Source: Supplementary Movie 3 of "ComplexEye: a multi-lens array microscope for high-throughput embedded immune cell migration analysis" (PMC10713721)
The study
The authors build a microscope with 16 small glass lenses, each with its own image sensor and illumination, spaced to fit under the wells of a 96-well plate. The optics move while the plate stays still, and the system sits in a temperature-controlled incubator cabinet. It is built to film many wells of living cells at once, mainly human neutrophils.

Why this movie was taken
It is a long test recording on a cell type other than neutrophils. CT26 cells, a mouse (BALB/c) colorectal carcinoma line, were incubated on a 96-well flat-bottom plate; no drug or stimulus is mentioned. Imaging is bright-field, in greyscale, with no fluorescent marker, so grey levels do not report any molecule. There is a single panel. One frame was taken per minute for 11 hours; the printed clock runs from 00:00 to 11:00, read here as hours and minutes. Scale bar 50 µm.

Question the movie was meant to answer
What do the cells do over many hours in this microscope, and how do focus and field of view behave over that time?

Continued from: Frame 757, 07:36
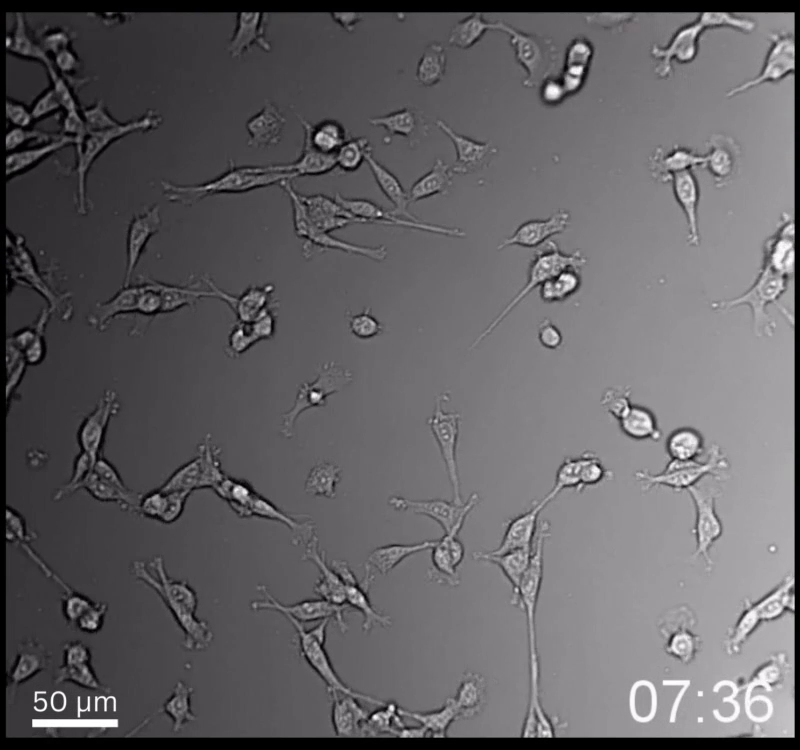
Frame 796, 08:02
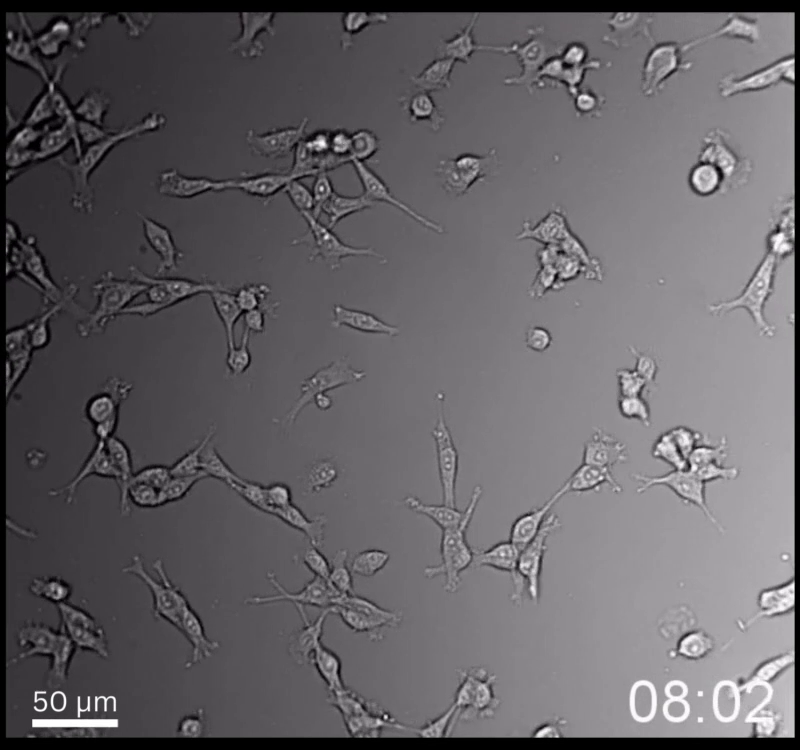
Several of the mitotic CT26 cells flagged earlier complete division, while neighbouring cells round up or lose anchored processes. In the cluster right of centre, the round cell cleaves between 07:40 and 07:44, and its daughters still bleb at 08:02. The rounded upper-centre cell also gives several bright lobes by 07:44, supporting division. The compact partner that had lost its outer neighbour becomes box-shaped, then constricts into two bodies by 07:49, so its earlier compaction was probably mitotic rounding rather than elastic recoil. The freed end of the nearby chain, by contrast, respreads undivided by about 07:44.

At the upper right, the long cell drops its tail and rounds between 07:53 and 07:57, a new candidate. One at the top of the left-hand chain rounds too, with a smaller cell pressed alongside it, but its nucleus is still outlined, so mitosis is not shown.

Long tails also fail abruptly: the spread cell right of centre loses its tail between 07:53 and 07:57, and the tall group its lower process by 08:02, as expected if rear adhesions release under myosin tension. The pair born by 06:48 only loosens into ragged lobes from about 07:53, so respreading can take more than an hour.

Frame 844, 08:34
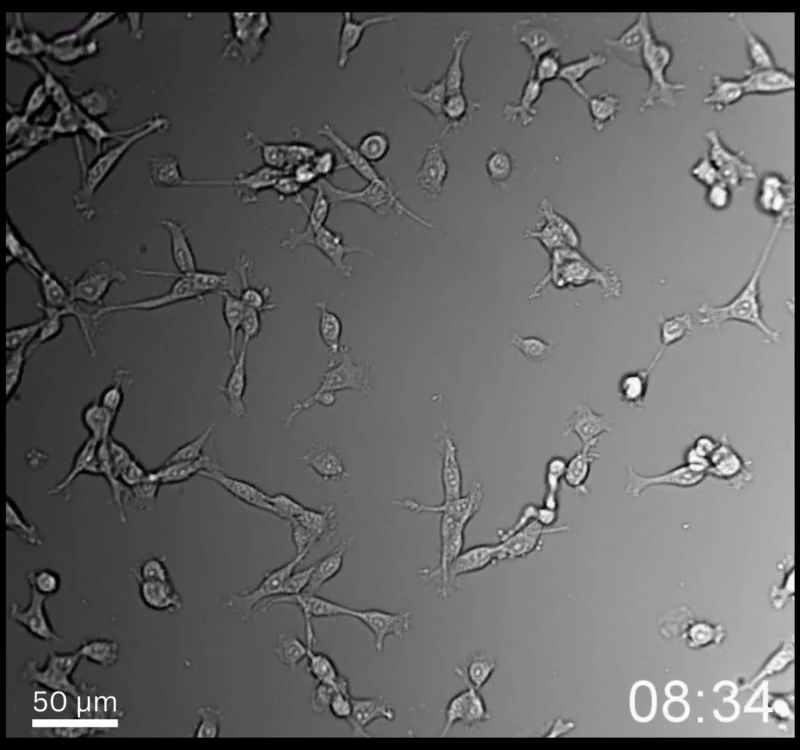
The CT26 cells are dividing while still tethered to neighbours, and one of the two cells seen rounding earlier proves mitotic. The round upper-right cell splits between 08:13 and 08:18 and then becomes lobed. The one atop the left-hand chain does not divide: a smaller neighbour climbs past it between 08:17 and 08:34, which can pass for cleavage, while the round cell keeps its nuclear outline and draws into a drop with a stalk. Inside the chain right of centre, a cell rounds by 08:24, lengthens, and by 08:34 is a dumbbell joined by a narrow neck, probably late cytokinesis with neighbours attached on both sides.

Crawling draws other links out. A ragged cell in the upper centre resolves into two bodies by about 08:20, joined by a thin bridge that is gone by 08:34; these are probably sisters completing separation, though two overlapping cells would look alike. In the three-cell chain near the right, the leading cell migrates off, its rear thinning into a tether from about 08:20 while a partner stays round. The daughters born at about 07:44 are still bright and lobed after nearly 50 minutes, whereas the small stranded round cell respreads as adhesion recovers.

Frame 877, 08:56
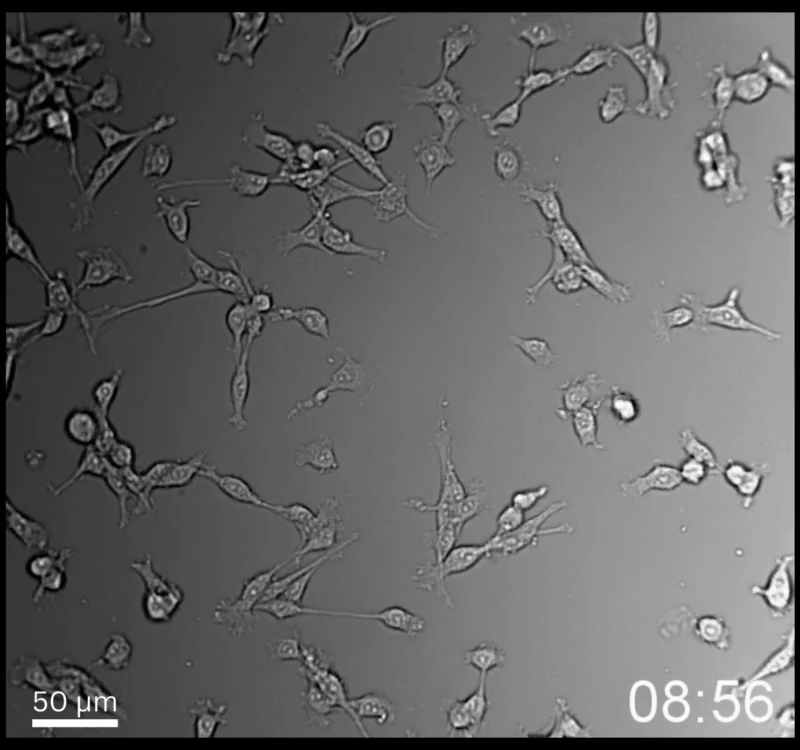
Opposing pulls are rearranging the CT26 network: cells draw out tethers, lose them and reset their fronts within minutes. Near the right, the leading cell meets the three-armed cell by 08:41 while still tethered to its round partner. The tether is gone by 08:48, and by 08:52 the leader has compacted and faces a ragged margin back the way it came, perhaps because contact suppressed protrusion at its old front. The three-armed cell then loses its own long process between 08:52 and 08:56, leaving a short stub, as expected when anchorage fails under myosin tension.

The dumbbell's neck shortens, and two similar bodies remain together after the upper pair breaks away between 08:45 and 08:48, supporting division; the failed link was with neighbours, not between sisters.

New contacts still form: left of centre, a lone cell turns and reaches the adjacent group by 08:56. Atop the left-hand chain, the stalked drop-shaped cell gives up its stalk and becomes a smooth, larger sphere by about 08:52, a stronger mitotic candidate than its earlier partial rounding.

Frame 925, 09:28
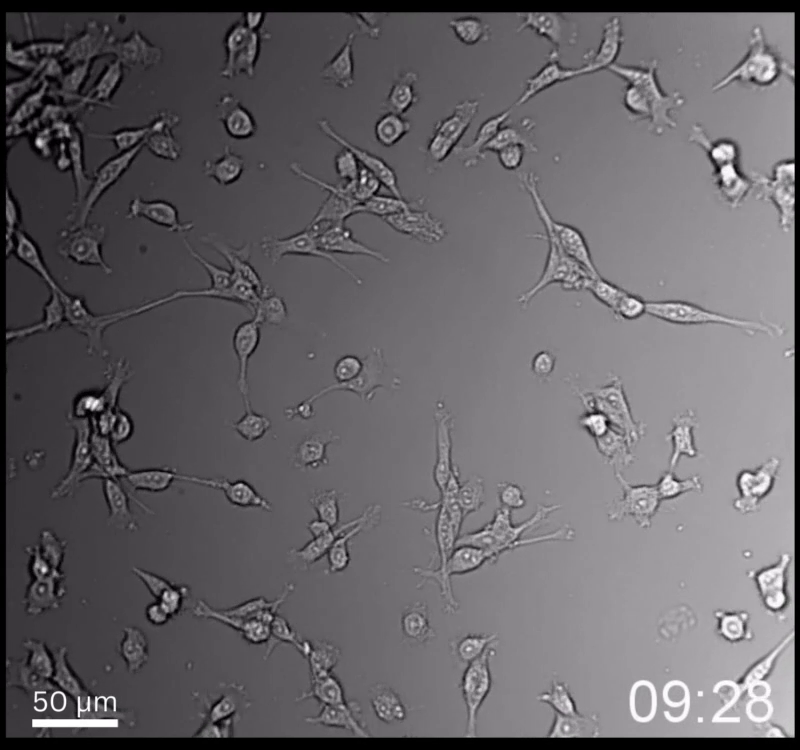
The CT26 cells are exchanging partners, and the repolarisation noted earlier proves to be a true change of direction. Near the right, the compact leader crawls back along its new ragged margin, with the formerly three-armed cell moving behind it. The leader reaches the tall group by about 09:12 and rounds while still attached, as its follower stretches a long tail. At the group's other end, the top cell meets an isolated neighbour by 09:06, draws out its link, then lets go between 09:17 and 09:22 to join the upper chain. Traction probably outweighs weak cell–cell adhesion.

Two cells likewise leave the upper-centre group, lose their tails and become compact. Left of centre, a cell from the star reaches the adjacent flat cell with a thin process, then its body follows.

The sphere atop the left-hand chain divides: it becomes two bright bodies by about 09:08, then blebs. It had been round or drop-shaped for over an hour, so much of that rounding preceded mitosis. The lone cell right of centre is round from about 09:14, a mitotic candidate.

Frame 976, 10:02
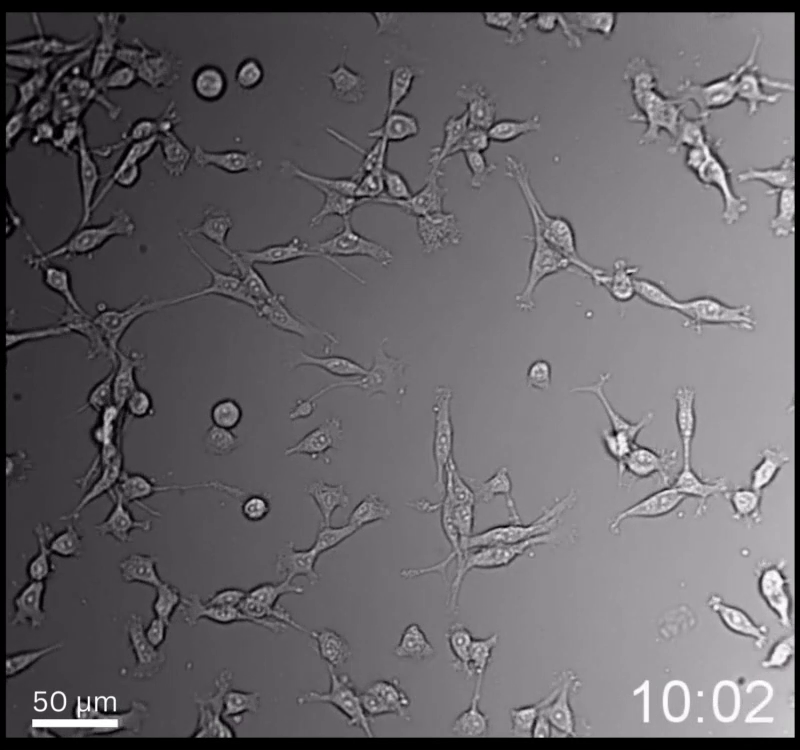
The CT26 cells are respreading and relinking while a fresh set rounds up. The bright, lobed bodies at the upper right elongate and touch the ragged cell above by 09:56, as daughters would when cortical tension falls and adhesions re-form. Those in the left-hand chain and at the lower left also draw out into chains.

Left of centre, the hanging cell lets go of the group above by 09:38. The process to its lower partner then shortens, and it is round against that partner by 09:56, probably because contraction pulled it toward its remaining anchor. Another rounds by 09:45 at the end of its long, thin tether, and two more round near the top. All are mitotic candidates.

In the chain near the right, a spindle cell slides past its rounded neighbour, which blebs but shows no cleavage; the outermost cell shortens its tail.

The lone round cell right of centre now looks a weak mitotic candidate: about 50 minutes on, it has not divided and intermittently protrudes small processes.

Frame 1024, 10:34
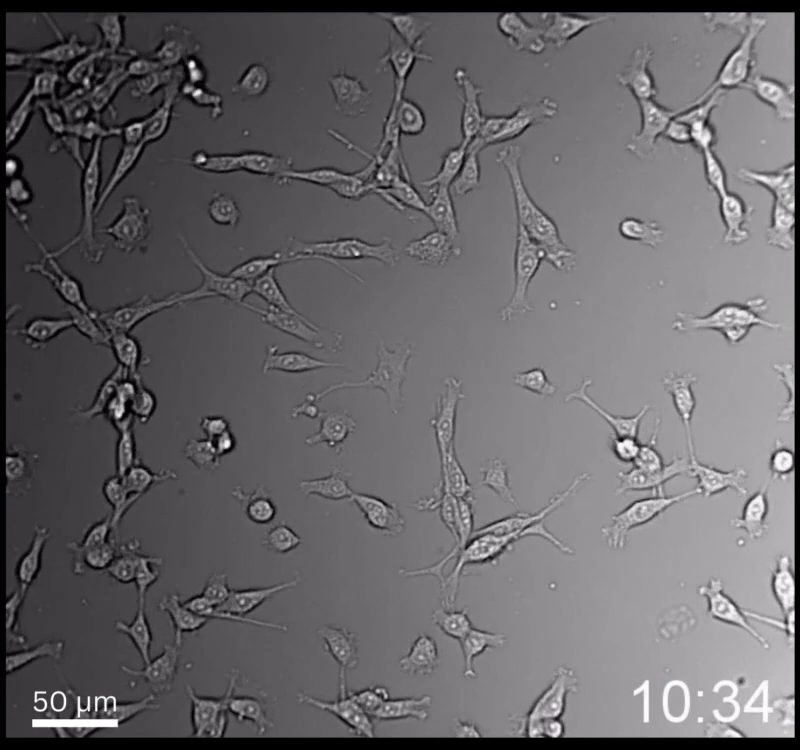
The CT26 cells complete at least two more mitoses, while other rounded cells do not divide. Of the two round cells near the top, the larger lengthens and constricts by 10:08, then becomes bright and lobed by 10:13; its neighbour only flattens. The cell round against its partner left of centre splits into blebbing lobes by 10:18, so its rounding was mitotic rather than just contraction toward its remaining anchor. The lone cell right of centre is still one compact body, only pushing out small ruffles and points, so that mitotic candidate should be dropped.

The chain near the right parts between 10:08 and 10:13. Its blebbing cell crawls off undivided and the outer part compacts, but the tall group's straight tail persists until 10:29 and is gone by 10:34. Probably the cell–cell link failed first, the tail's substrate adhesions later.

The long-tethered cell loses its tether by 10:29, still uncleaved; the body beside it migrated from the broken chain below and is not a daughter. In the upper left, a cell leaves its group behind a spindle partner, and together they reach the upper-centre network.

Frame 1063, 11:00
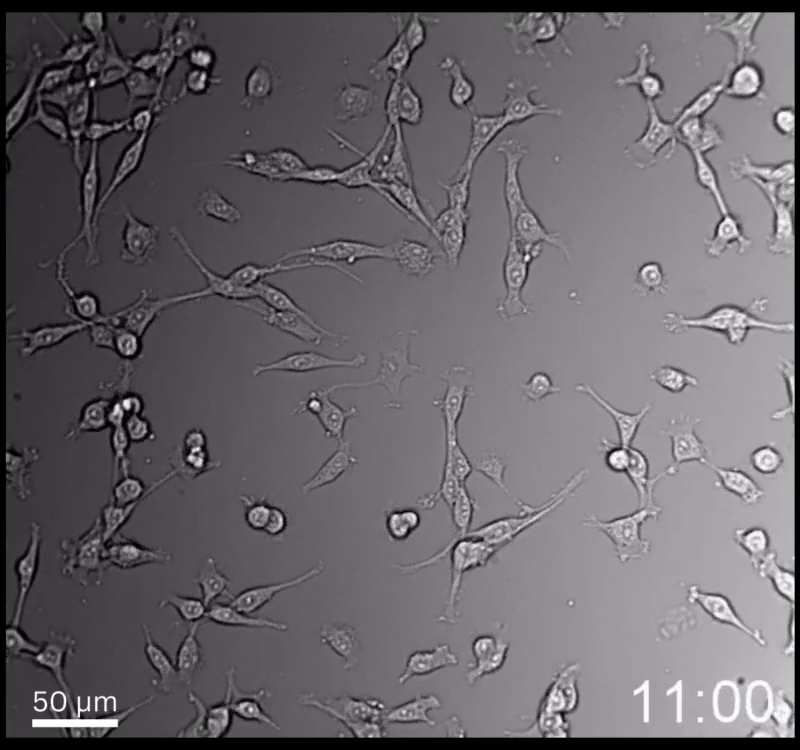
The CT26 cells are still rounding up, crawling and changing partners at 11 hours. In the central pair, one cell crawls off as a spindle by 10:50, and within about three minutes its partner contracts into a compact, two-lobed body that stays lobed to 11:00. It shows no smooth round stage first, so division is unproven; two cells left overlapping when the spindle pulled free would look alike. The formerly tethered cell now looks paired, but its migratory neighbour has moved against it, so division is unproven there too. Two upper-right cells round up by 10:56, and a lined cell in the left-hand chain, probably at metaphase, stays round after its lower link thins away; their fate falls beyond the recording.

Roundness also accompanies migration: the lone refractile cell beneath the upper-right chain swings its small ragged front downward and travels roughly 25 µm. Left of centre, the left-hand chain reaches the compact daughters with a long process.

Repeated divisions and free substrate suggest healthy growth without sheet formation. Nuclei remain sharp and immobile debris keeps its place, so focus and field held throughout.

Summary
CT26 cells crawl by coordinating protrusion, substrate grip, contraction and rear release. Here the cells rapidly change shape and polarity, make thin contacts, and break them within minutes, probably when myosin tension exceeds weak adhesion. That fits their published lack of E-cadherin and Epcam expression (PMC4007559). One isolated cell reverses front and rear by 04:58 and again by 05:16.

The cells also proliferate throughout, starting before 01:04, when a rounded cell at the top edge has become two lobes. An upper-centre cell rounds by 01:24, is bilobed by about 01:40 and yields elongated daughters by 02:48. The large cell below centre drops both processes after 04:04, cleaves by 04:34 and produces lumpy daughters by 04:37. Further divisions follow near 06:48, 07:44, 08:13–08:18, 09:08 and 10:08–10:18. Rounding probably reflects cortical stiffening and loss of grip; daughters often bleb before re-forming adhesions and crawling, though some rounded cells never divide.

The sparse culture at 00:00 becomes denser by 11:00: the cell-covered area roughly doubles, from about a quarter to a half of the field, with spindle cells joined in shifting chains and stars and substrate still free.

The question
The movie answers clearly what the cells do: they migrate, exchange contacts and divide repeatedly for 11 hours without forming a sheet. The sequences at 01:24–02:48, 04:04–04:37 and 08:56–09:28 show this best. Division and migration continue late, with no obvious widespread death.

Focus and field are answered well. Nuclei, cell margins and thin processes remain resolved at 00:00, 04:37, 06:40, 08:56 and 11:00, and image sharpness never drops. Small particles apparently stuck to the plate shift only about 1–2.5 µm over hours, with no shared direction, so no large drift occurred. The pale remnant at the lower right does not move at all, but dirt fixed to the optics would do the same, so it is weak evidence. Between 07:52 and 07:53 the cells change as much as in about five minutes elsewhere, so a few minutes may be missing there. Correction during processing and growth rates remain unknown; cells entering or leaving the field also affect density.

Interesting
1. Some cells divide while tethered: the chain cell forms a dumbbell by 08:34. Retained links could orient division or guide daughter placement. Tethered division is fairly certain, guidance a guess. Test with actin and tubulin reporters, comparing division axes after laser-cutting tethers.

2. Rounding has several outcomes. Some cells cleave within roughly 15–40 minutes. The cell atop the left-hand chain is round or drop-shaped from about 07:57, keeps its nuclear outline for much of that time, and cleaves only by 09:08. The lone cell right of centre stays compact from 09:14 to 11:00 without dividing. Interphase cells can also round when they partly lose adhesion (PMC10165398), so these could be low-adhesion states; failed or delayed mitosis is the alternative. The outcomes are clear, the causes are not. Test with DNA and cell-cycle reporters.

3. Contact may both redirect and recruit cells. The leader near the right meets another cell by 08:41, faces back by 08:52 and is followed by 09:12. Contact inhibition of locomotion followed by chain migration is plausible, but confidence is low because spontaneous reversals also occur. Test by comparing tracked reversal rates after contact with those of isolated cells, then blocking Rac signalling or cadherins other than E-cadherin.

